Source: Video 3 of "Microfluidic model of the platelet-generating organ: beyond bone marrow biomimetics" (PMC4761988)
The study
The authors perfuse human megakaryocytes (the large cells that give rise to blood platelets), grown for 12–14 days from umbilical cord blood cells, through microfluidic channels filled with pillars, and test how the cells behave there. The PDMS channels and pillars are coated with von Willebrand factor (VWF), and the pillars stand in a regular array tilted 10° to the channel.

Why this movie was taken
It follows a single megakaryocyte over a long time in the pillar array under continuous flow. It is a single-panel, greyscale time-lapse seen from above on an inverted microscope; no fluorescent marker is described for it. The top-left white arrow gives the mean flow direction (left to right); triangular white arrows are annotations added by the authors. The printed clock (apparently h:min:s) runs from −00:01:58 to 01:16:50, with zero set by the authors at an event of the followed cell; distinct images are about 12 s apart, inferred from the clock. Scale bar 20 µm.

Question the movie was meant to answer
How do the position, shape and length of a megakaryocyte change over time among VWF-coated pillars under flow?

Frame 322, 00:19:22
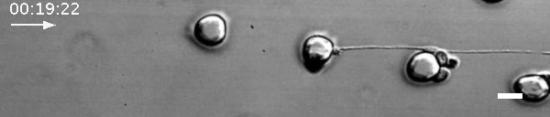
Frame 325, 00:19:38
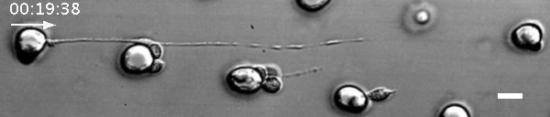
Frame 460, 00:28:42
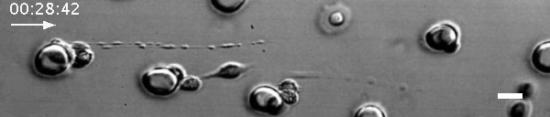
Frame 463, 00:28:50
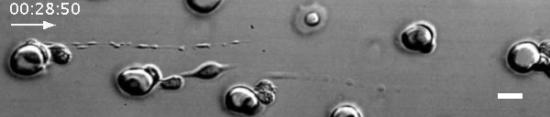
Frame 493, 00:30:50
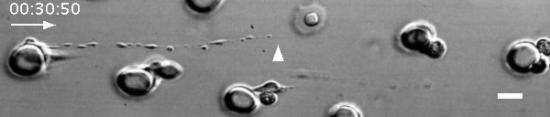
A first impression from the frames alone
The smooth arm becomes a bead row within about two minutes of losing its anchor. Seen: the arm is smooth while held by two pillars at 24:58, loses its first anchor by 25:38, and at 27:22 lies as a long row of beads with fairly regular spacing. Known: membrane tubes can pearl when tension or cortical mechanics change, and proplatelets bead before release. Inference: the same material switches state when its mechanical boundary conditions change, so beading may be a fast mechanical instability of a thinning tube rather than a slow assembly programme. Active cortical contraction remains possible.

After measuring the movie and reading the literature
A cell thread beads after losing one anchor
In one event, a platelet-forming cell's thread slipped off one of its two pillars, nearly doubled in length in the flow and became a row of beads within about two minutes, but its thinnest part was already growing uneven before it slipped, so the slip is not shown to be the cause.

The tests that would establish cause cannot be run here: no anchor was cut, no drug used, and tube diameter and tension cannot be measured. What follows rests on one event in one cell.

A megakaryocyte thread is held at two pillars. Between 25:30 and 25:38 its upstream arm leaves the first pillar, swings over the second and lies beside the strand already trailing there. Images 8 s apart follow it throughout, so the bead row is this arm. The first reader's observation is right.

Two details change its meaning. First, the arm was not in a steady state before release. From about 24:10-24:30 it dimmed and became uneven next to the first pillar: variation there rose from about 0.18 to 0.47 by the last attached frame. Second, release was followed by fast stretching, about 1.7-2 fold in 64 s. The old attached end, now the free tip, became clear dots in 40-48 s. The part near the second pillar did not change for about a minute, then its variation rose from about 0.39 to 0.68. Spacing was 10-17 µm and not very regular. Not every measure agrees: a fixed-window score over the whole arm fell and then rose before release, probably because debris and a pillar edge lay in the window.

This order fits a tube that beads as flow stretches and thins it. Losing an anchor is not needed: 3 of 3 other threads examined in the movies beaded with no release seen, namely the same cell's downstream strand eight to ten minutes earlier, another cell in this movie and the Video 2 strand. But these threads had a free tip, like the arm after release. They cannot rule out that being held at both ends delays beading, and they appear to bead more slowly than the freed arm, although rates were not compared. So release may have hastened the change; it is not shown to have caused it. Early thinning may have weakened the hold, or a passing cell, which reaches the pillar at that moment, may have dislodged the arm. Passive instability versus active remodelling is untested.

The paper contains most of this. Fig. 3b marks 'dissociation from 1st pillar', then a steep length rise and rupture; Fig. 3a shows the bead row. Fig. S3a shows a smooth cylinder becoming a necklace within 280 s. What was read does not connect anchor loss to beading. Tension-related pearling is known in axons. What is left as new is the order of events in one arm and the question whether a two-point hold delays beading, which cutting one anchor beside a matched uncut thread would answer.

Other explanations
1. Release is itself the switch, by changing the boundary condition or tension (about 25%). For: CV 0.27 to 0.46 within 50 s of release; fairly smooth for minutes while held at two points; comparison threads all have a free tip. Against: the quarter next to pillar 1 reaches CV 0.47 while still held at both ends; the part next to pillar 2 does not change for about 64 s after release. n = 1.
2. Reverse order: thinning or early beading weakened the hold at pillar 1 (about 20% as a contributor; compatible with the best explanation). For: dimming 61 to 38 before release. Against: a passing cell reaches pillar 1 at frame 413 and may have knocked the arm off.
3. Active programme, microtubule- or myosin-driven (about 15%): nothing here tests it and a 1-2 min course does not exclude it.
4. Beads belong to another cell or the older strand: rejected for the main row by tracking; faint dots at 417-419 overlap the old strand and are ambiguous.
5. Focus or contrast artefact: unlikely; neighbouring objects stay sharp, beads move as material, and Fig. 3a shows the same row.

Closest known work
Nearest opened: PMC4761988 (source; opened). Same cell; release, fast lengthening and the bead row are plotted or shown, and smooth-to-necklace in minutes is shown in a thread. Left as new: only the order (uneven next to the failing anchor before release, free end beading first, part near the remaining anchor last) and its suggested link to release, n = 1.
PMC11706780 (opened, passages): axon pearling by membrane mechanics, and states that larger axons pearl when tension or osmotic pressure changes; same proposed mechanism, different cell and scale, with drug tests that are absent here.
PMC8540318 (opened, passages): on-chip proplatelet elongation and fragmentation; no anchor loss or instability found in the passages.
PMC7018976: abstract opening only; model of beaded nanotubes. PMC4026785 (reversible pearling on loss of the actin cortex, cited in PMC11706780): tried, not available.
From memory, untested: a 2020 model of flow-accelerated platelet formation as an elasto-hydrodynamic instability; search in a check did not return it, but if recalled correctly it already proposes the reader's mechanism.

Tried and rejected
Beads from another cell: rejected by tracking. Arm evenly smooth until release: rejected near pillar 1. Anchor loss necessary for beading: rejected by 3 of 3 attached threads in the movies, though all had free tips. My earlier wording that attached threads bead 'just as fast' is withdrawn: rates were not measured and they look slower. Spacing against diameter: not attempted, tube at pixel limit. Repeat in Video 2, frames 677-733: the bead row is lost downstream rather than folding over, so not a repeat. Background band in a check contained an object (maximum 117) and was not used. Laser cutting, blebbistatin, microtubule stabilisation: cannot be run on a movie.

